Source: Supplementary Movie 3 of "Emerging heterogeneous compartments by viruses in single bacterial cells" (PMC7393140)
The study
The authors use live-cell fluorescence microscopy and fixed-cell FISH to follow where viral DNA, viral transcripts, host replication proteins and virus particles are located in Escherichia coli infected by phage lambda.

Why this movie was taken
It is an example infection of reporter strain LZ1557 (dam−) by reporter phage λLZ1576, on an M9-maltose agarose pad at 30 °C. Five panels show the same cell over phase contrast: Merge; Single DNA (yellow, SeqA-mKO2, binds methylated DNA brought in by the infecting phage; the phage's cI lysogeny reporter uses the same fluorophore); DnaB (blue, DnaB-mTurquoise2, host replicative helicase); Replicated DNA (red, TetR-mCherry, binds tetO arrays in all phage genomes; unbound TetR also fluoresces); Capsid (green, gpD-mNeongreen, capsid protein and lytic reporter). Images were taken every 10 min; the printed clock runs from 0 to 180 min. The scale bar is unlabelled (2 µm in the paper's figures). Whether contrast is fixed is not stated.

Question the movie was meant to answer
How are the four signals distributed within the cell during infection, and do their distributions change or relate to one another?

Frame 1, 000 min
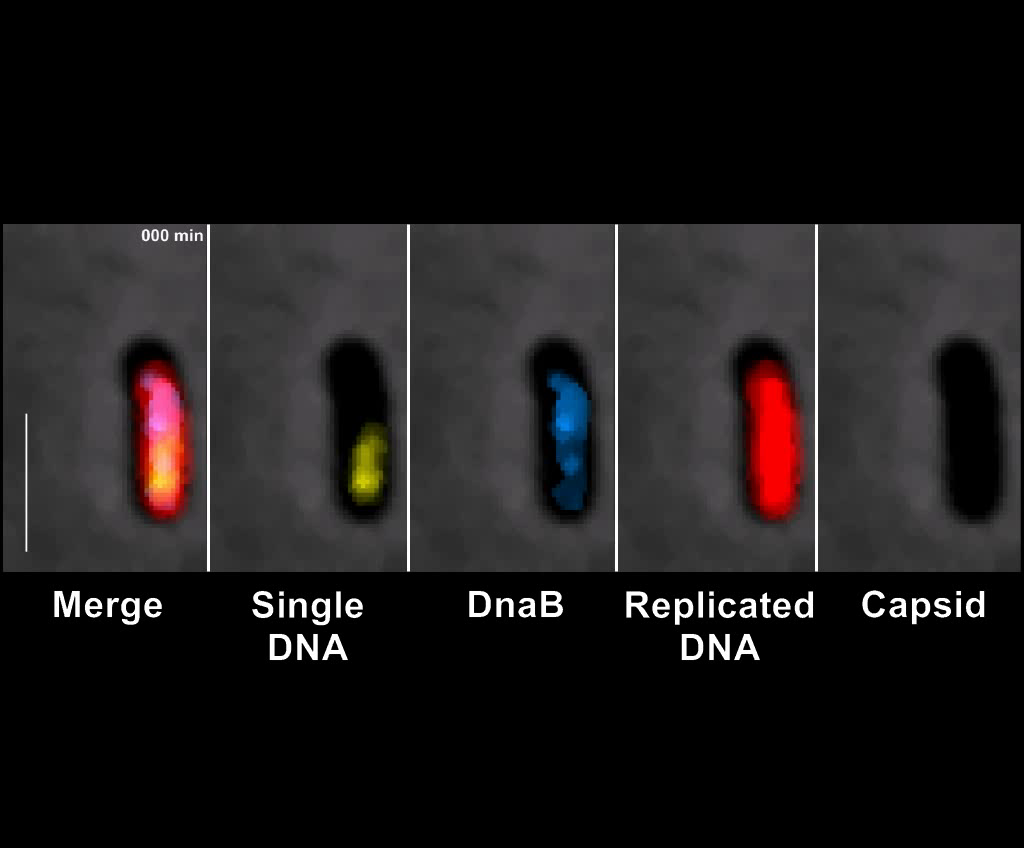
Phage lambda injects linear DNA that circularizes in the E. coli cytoplasm, then depends on host machinery to copy it: in other work, lambda O binds the phage origin and lambda P delivers the host helicase DnaB there. Replicated genomes feed either late gene expression, capsid assembly and lysis, or lysogeny under CI. Because this host lacks Dam methylase, SeqA can mark the methylated strands that came in with the phage, while TetR can mark any genome carrying tetO. The movie asks whether phage DNA, helicase and capsids gather in particular parts of the cell.

At time zero the cell is a single intact rod, apparently early in infection. SeqA forms a broad patch through one half, brightest near that pole, without a compact focus. It could include newly arrived phage DNA, but uninfected cells of this strain also hold SeqA in broad patches (the paper's Supplementary Movie 1), so some or all of it may be SeqA not yet drawn onto methylated phage DNA. DnaB is patchy along the cell, with its strongest spot near midcell and a weaker one within the SeqA region; these may be host replication forks, so phage recruitment is not established. TetR fills most of the cell without distinct foci, as expected if it is mostly unbound, and its strong signal could hide a small focus. No gpD is detectable, so late lytic expression has not visibly begun.

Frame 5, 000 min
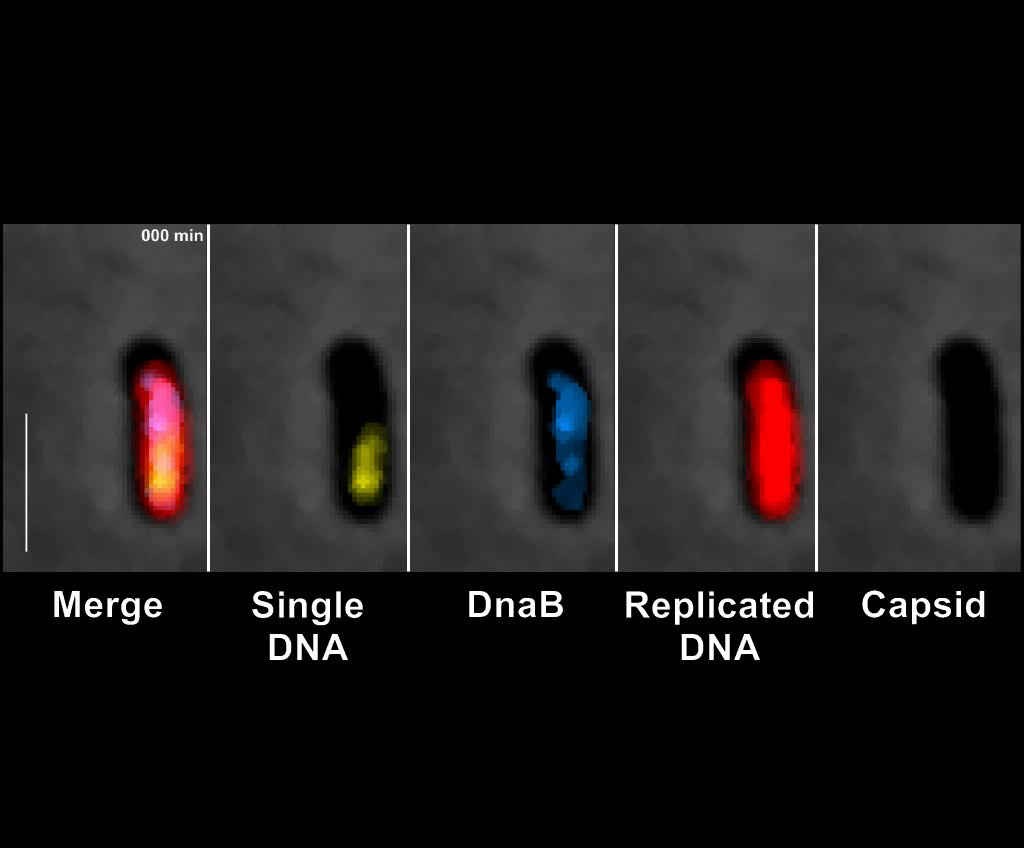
The infected cell has not advanced: the clock still reads 000 min, and SeqA, DnaB, TetR and gpD keep exactly the same distributions, so this is the same time point held on screen rather than a second observation. The unchanged pattern therefore says nothing about whether the SeqA patch or the DnaB patches stay put in the living cell; in a bacterium, both could shift well within the 10 min between images. What stands is the starting arrangement, with a broad SeqA patch in one half, the strongest DnaB spot near midcell, and no detectable capsid protein. The next time point can show whether SeqA gathers into the compact focus expected of methylated phage DNA, and whether DnaB gathers beside it.

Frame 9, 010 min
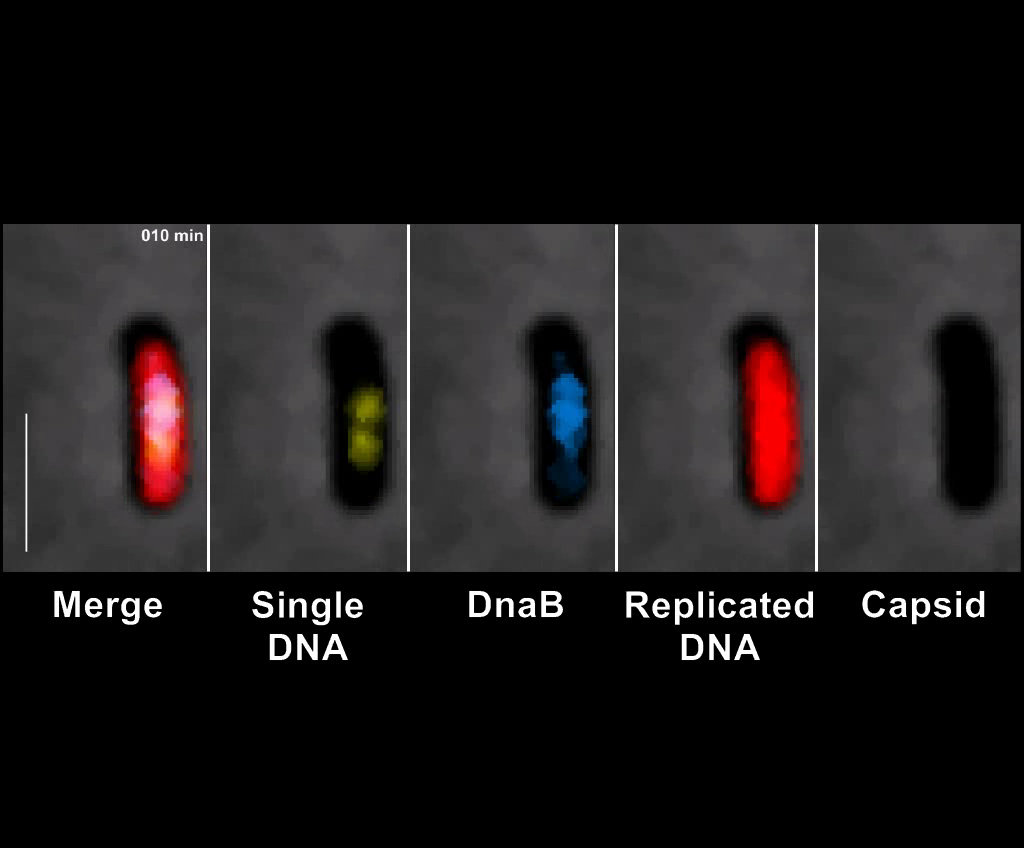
Phage DNA is still not clearly located in the host. SeqA's broad patch has moved from one half to around midcell and now shows two dim lobes, but it remains as spread out as at time zero, with no compact focus. Unengaged SeqA, or SeqA loosely held on the host chromosome, could redistribute in this way; in uninfected cells of this strain it also lies in broad, sometimes two-lobed patches (the paper's Supplementary Movie 1). If phage DNA is already inside, it could be mobile or out of focus, and the two lobes could then be two hemimethylated daughters or two phages. In other work, phages differ in DNA ejection time by up to tens of minutes [PMC5303824], so late entry is plausible.

DnaB has drawn in from its patchy spread toward the cell's middle, and its brightest region overlaps the SeqA lobe farther from the original pole, with only weak signal beyond the other. That would suit lambda P bringing helicase to phage origins, but both proteins lying on the nucleoid would look the same. TetR still fills the cell without a distinct focus, so amplification is not yet evident, and gpD remains undetectable.

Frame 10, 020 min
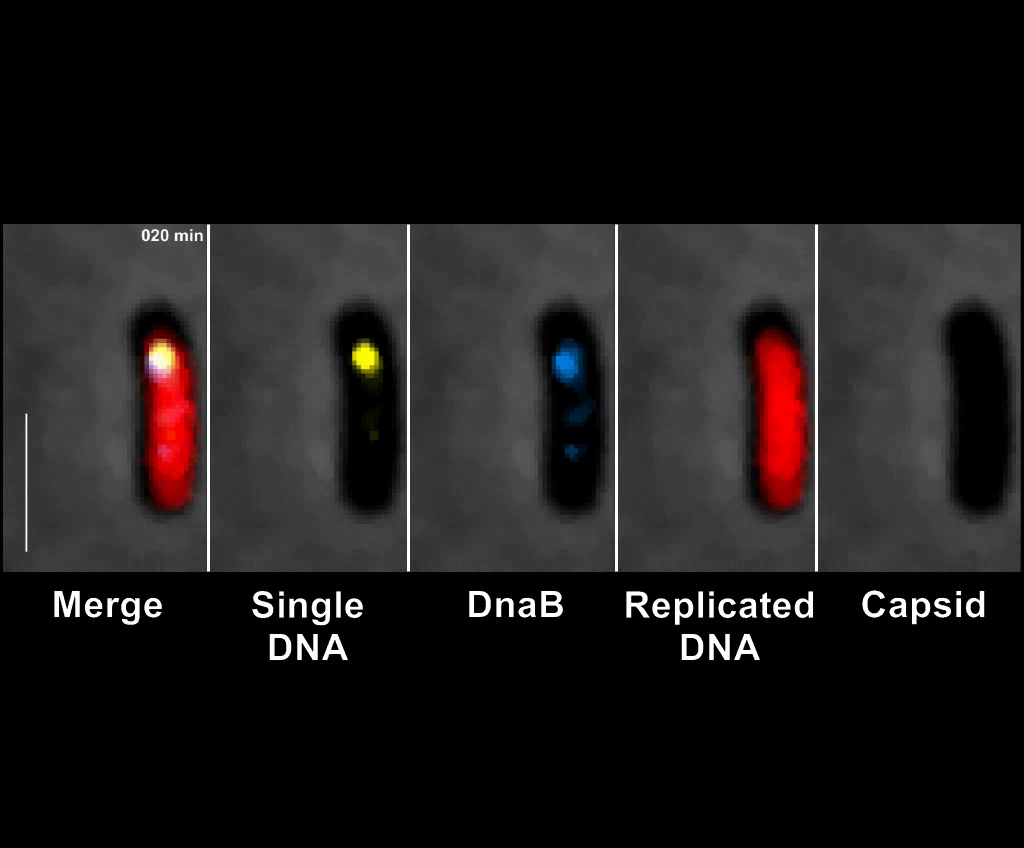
The phage DNA is now clearly visible in the host, and the helicase has concentrated at the same place. SeqA's broad patch has given way to one compact, bright focus about a quarter of the way along the cell, in the half opposite the patch seen at time zero, with only a trace left near midcell. Methylated phage DNA that has recently entered would draw SeqA from the rest of the cell in this way; alternatively, DNA already inside may have come into focus or slowed down. In other work, lambda DNA also favours the quarter positions of the cell [PMC5300877].

DnaB has its strongest focus almost on top of SeqA, and weaker patches along the rest of the cell have no comparable SeqA signal. This strengthens the case that lambda P has loaded DnaB at phage origins, with the weaker patches perhaps host forks, but a host fork lying beside the phage DNA would look similar. The brightness of the focus also makes bleaching a poor explanation for SeqA's dimness at 10 min. TetR remains cell-wide with no distinct focus and gpD is absent, so neither amplification nor late expression is visible yet.

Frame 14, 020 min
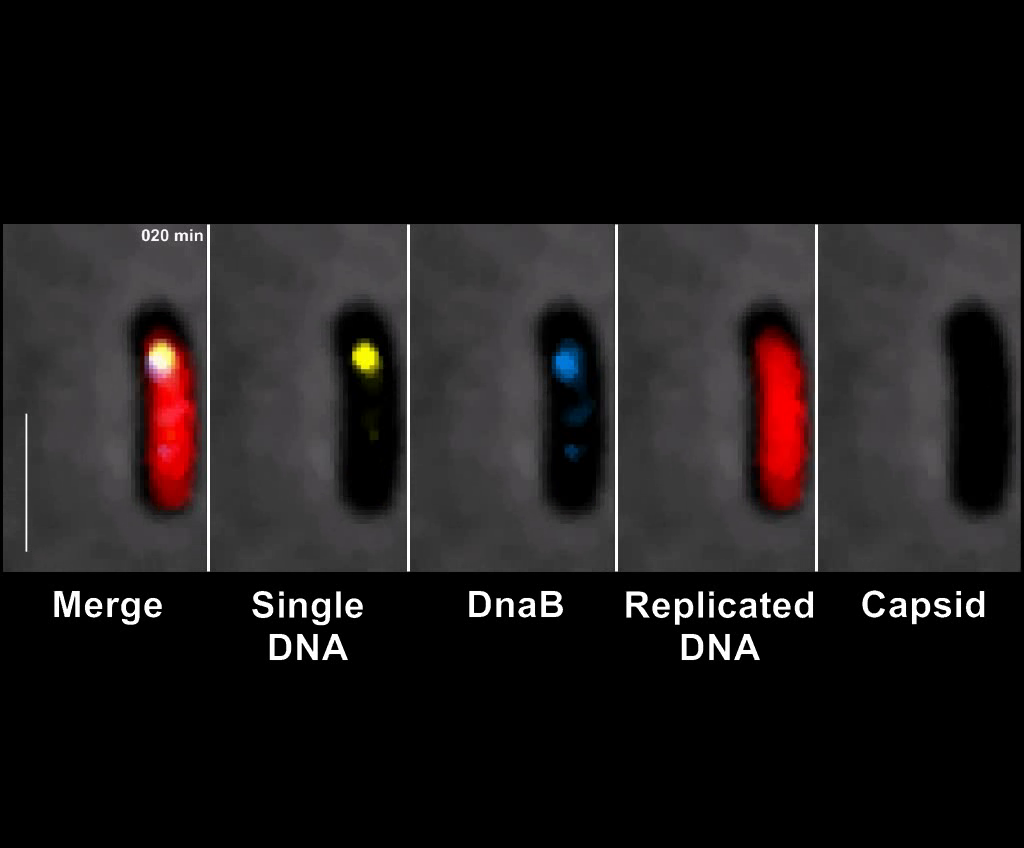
The infection has not advanced: the clock still reads 020 min and SeqA, DnaB, TetR and gpD are distributed exactly as before, so this is the same time point held on screen. The overlap of phage DNA and helicase near one pole therefore still rests on a single image, and its persistence here is not evidence of a stable complex.

The next time point can separate the explanations. If lambda P has loaded DnaB onto phage origins, the helicase should stay with the SeqA focus even if that DNA moves, and TetR should eventually gather nearby as new tetO-bearing genomes accumulate. If a host fork merely lay beside the phage DNA, the two signals could drift apart.

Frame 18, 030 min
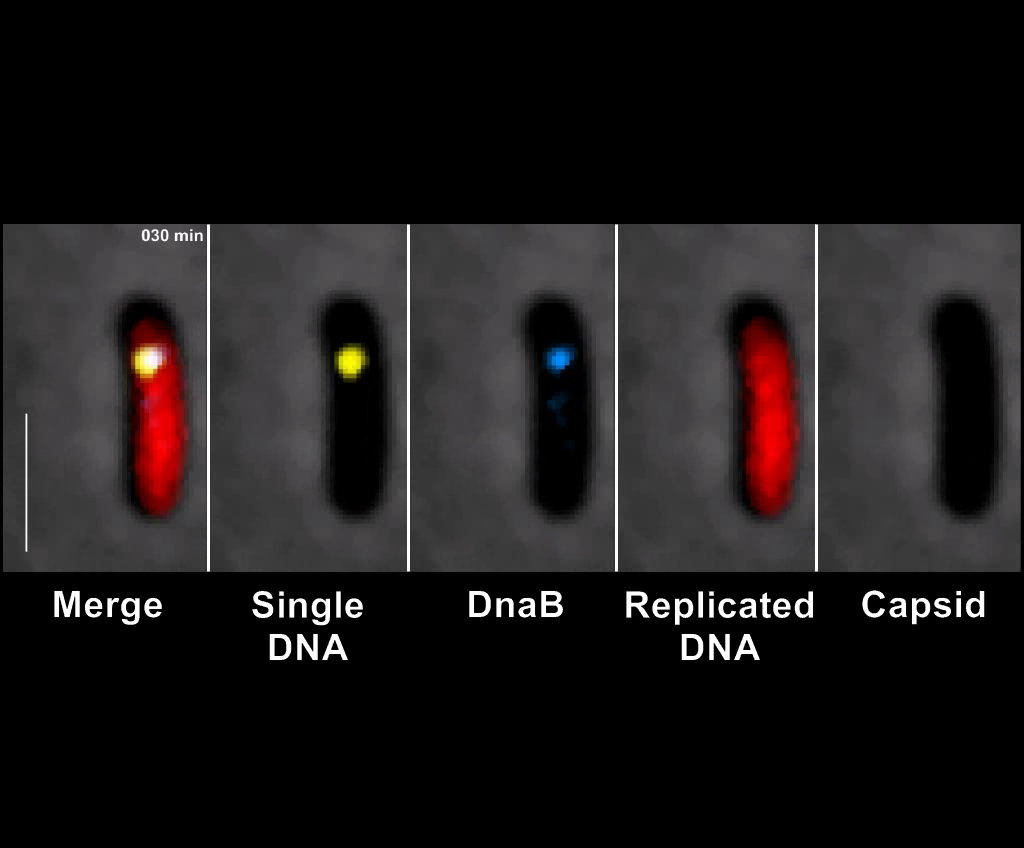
Phage DNA and host helicase have stayed together for a second time point, as expected if lambda P has loaded DnaB at the phage origin. SeqA is again one compact, bright focus in the same quarter of the cell, and the faint midcell trace is gone. DnaB's strongest focus, now smaller, still overlaps it, slightly to one side. Both have stayed in nearly the same place, so a nearby host fork is less likely but not excluded.

Elsewhere DnaB has faded, leaving only weak patches between this focus and midcell. The phage may be diverting helicase from host forks, but the main focus did not grow, so bleaching or a shift in focus could also explain the loss. The host is slightly longer, so it is probably still growing. TetR is dimmer and patchier, weakest toward the pole beside the phage DNA, with no distinct focus there, so amplification is still not evident. gpD remains undetectable, giving no sign of late expression.

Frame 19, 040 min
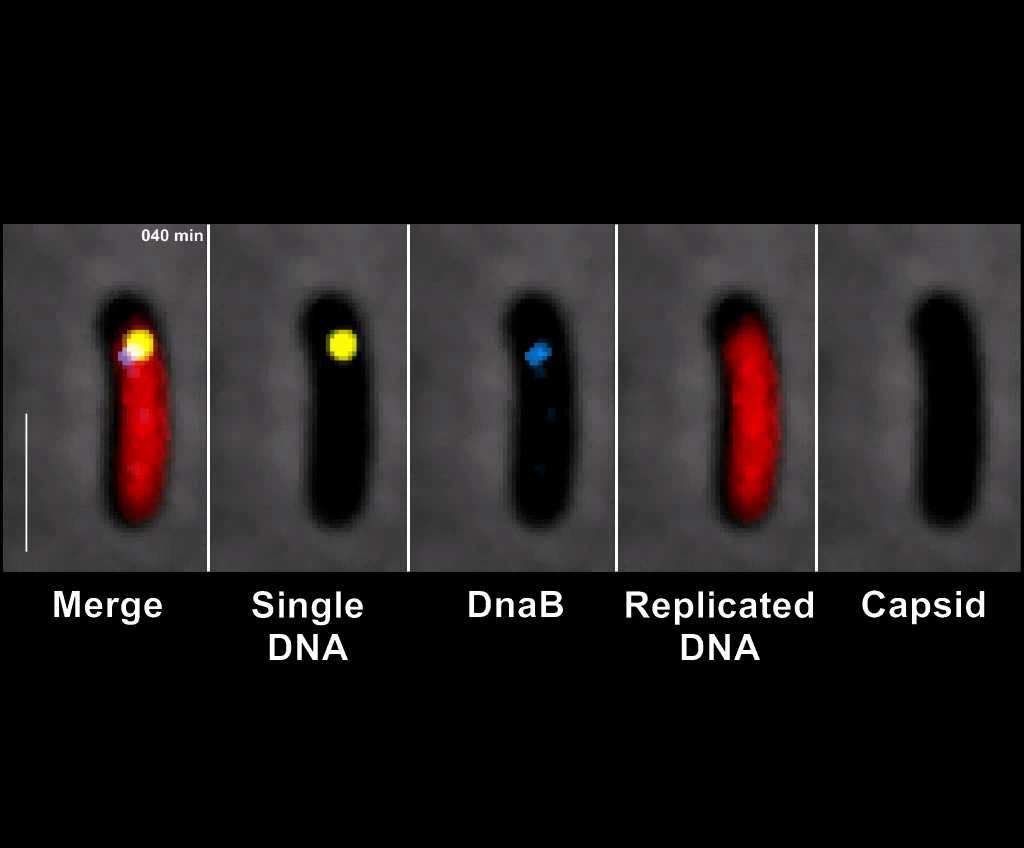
Phage DNA and DnaB remain partners for a third time point, which further favours phage-associated helicase over a chance encounter with a host fork. SeqA still marks one compact, bright focus, now slightly nearer its pole and across the cell's width. DnaB's main cluster still partly overlaps it but has become elongated and lies toward midcell, on the opposite side from its earlier offset. The two probably jostle within one small region, rather than forming a rigid complex; shifts this small are near the resolution limit.

A single SeqA focus does not show whether replication has begun: two hemimethylated daughters lying close together would look like one genome. TetR still fills most of the cell without a focus beside the helicase, so amplification is not yet visible. The host has lengthened again, so infection has not stopped its growth. There is neither gpD nor a cell-wide signal from the cI reporter, so neither fate is visible yet.

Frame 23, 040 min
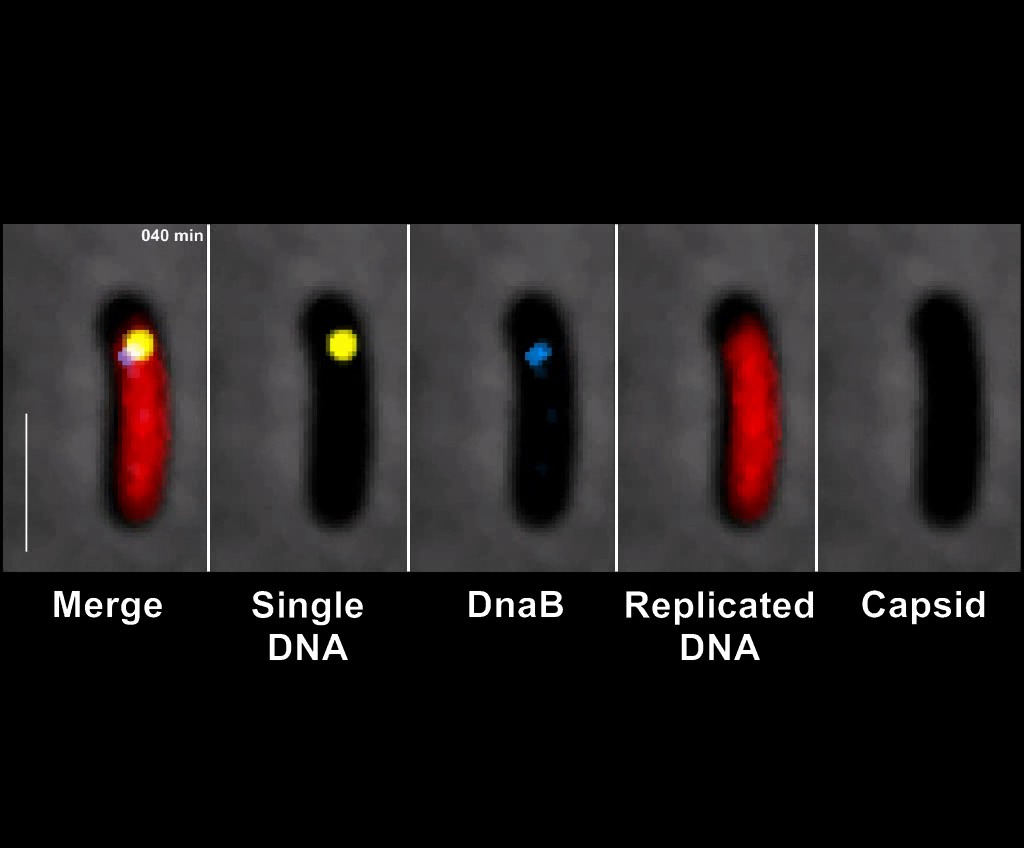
The infection has not advanced: the clock still reads 040 min, and SeqA, DnaB, TetR and gpD are distributed exactly as before, so this is the same time point held on screen. The phage DNA and helicase association therefore still rests on three separate images, at 20, 30 and 40 min, and their small offset gains no support from being repeated.

The next time points should be read with the markers' limits in mind. Without Dam methylase, newly made phage strands stay unmethylated, so each incoming genome can give at most two SeqA-bound daughters, however many copies follow. Amplification would have to appear as TetR gathering on new tetO-bearing genomes, probably near the DnaB cluster if that is where copying occurs. Cell-wide TetR still shows no such focus, but unbound protein could mask the first few copies, so replication may already have begun unseen.

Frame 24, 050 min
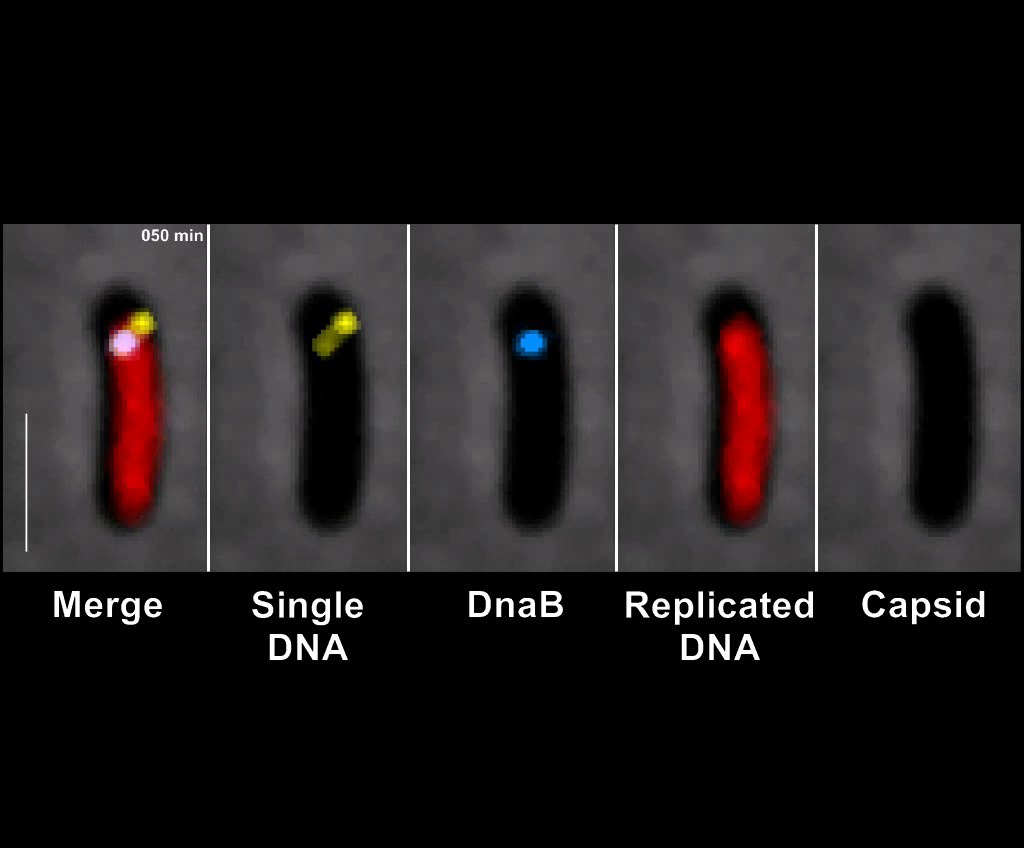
The phage DNA has probably separated into two linked or neighbouring parts, only one of which keeps the helicase. SeqA's single focus has become a bright spot nearer the pole, at one side of the cell, with a dimmer arm reaching across the cell's width. DnaB, elongated at 40 min, is now one compact, brighter focus over the end of that arm, not over the bright spot. This fits replication parting the two methylated strands, with one daughter still being copied. However, equal daughters should bind SeqA similarly unless one lies out of focus, and two co-infecting genomes, or one that moved during imaging, could look the same.

TetR now extends into the DnaB region and is slightly brighter there, perhaps the first tetO copies, but this is no stronger than patches elsewhere. DnaB's weaker patches are gone, which suits helicase being drawn to the phage, though bleaching or contrast could contribute. gpD remains undetectable.

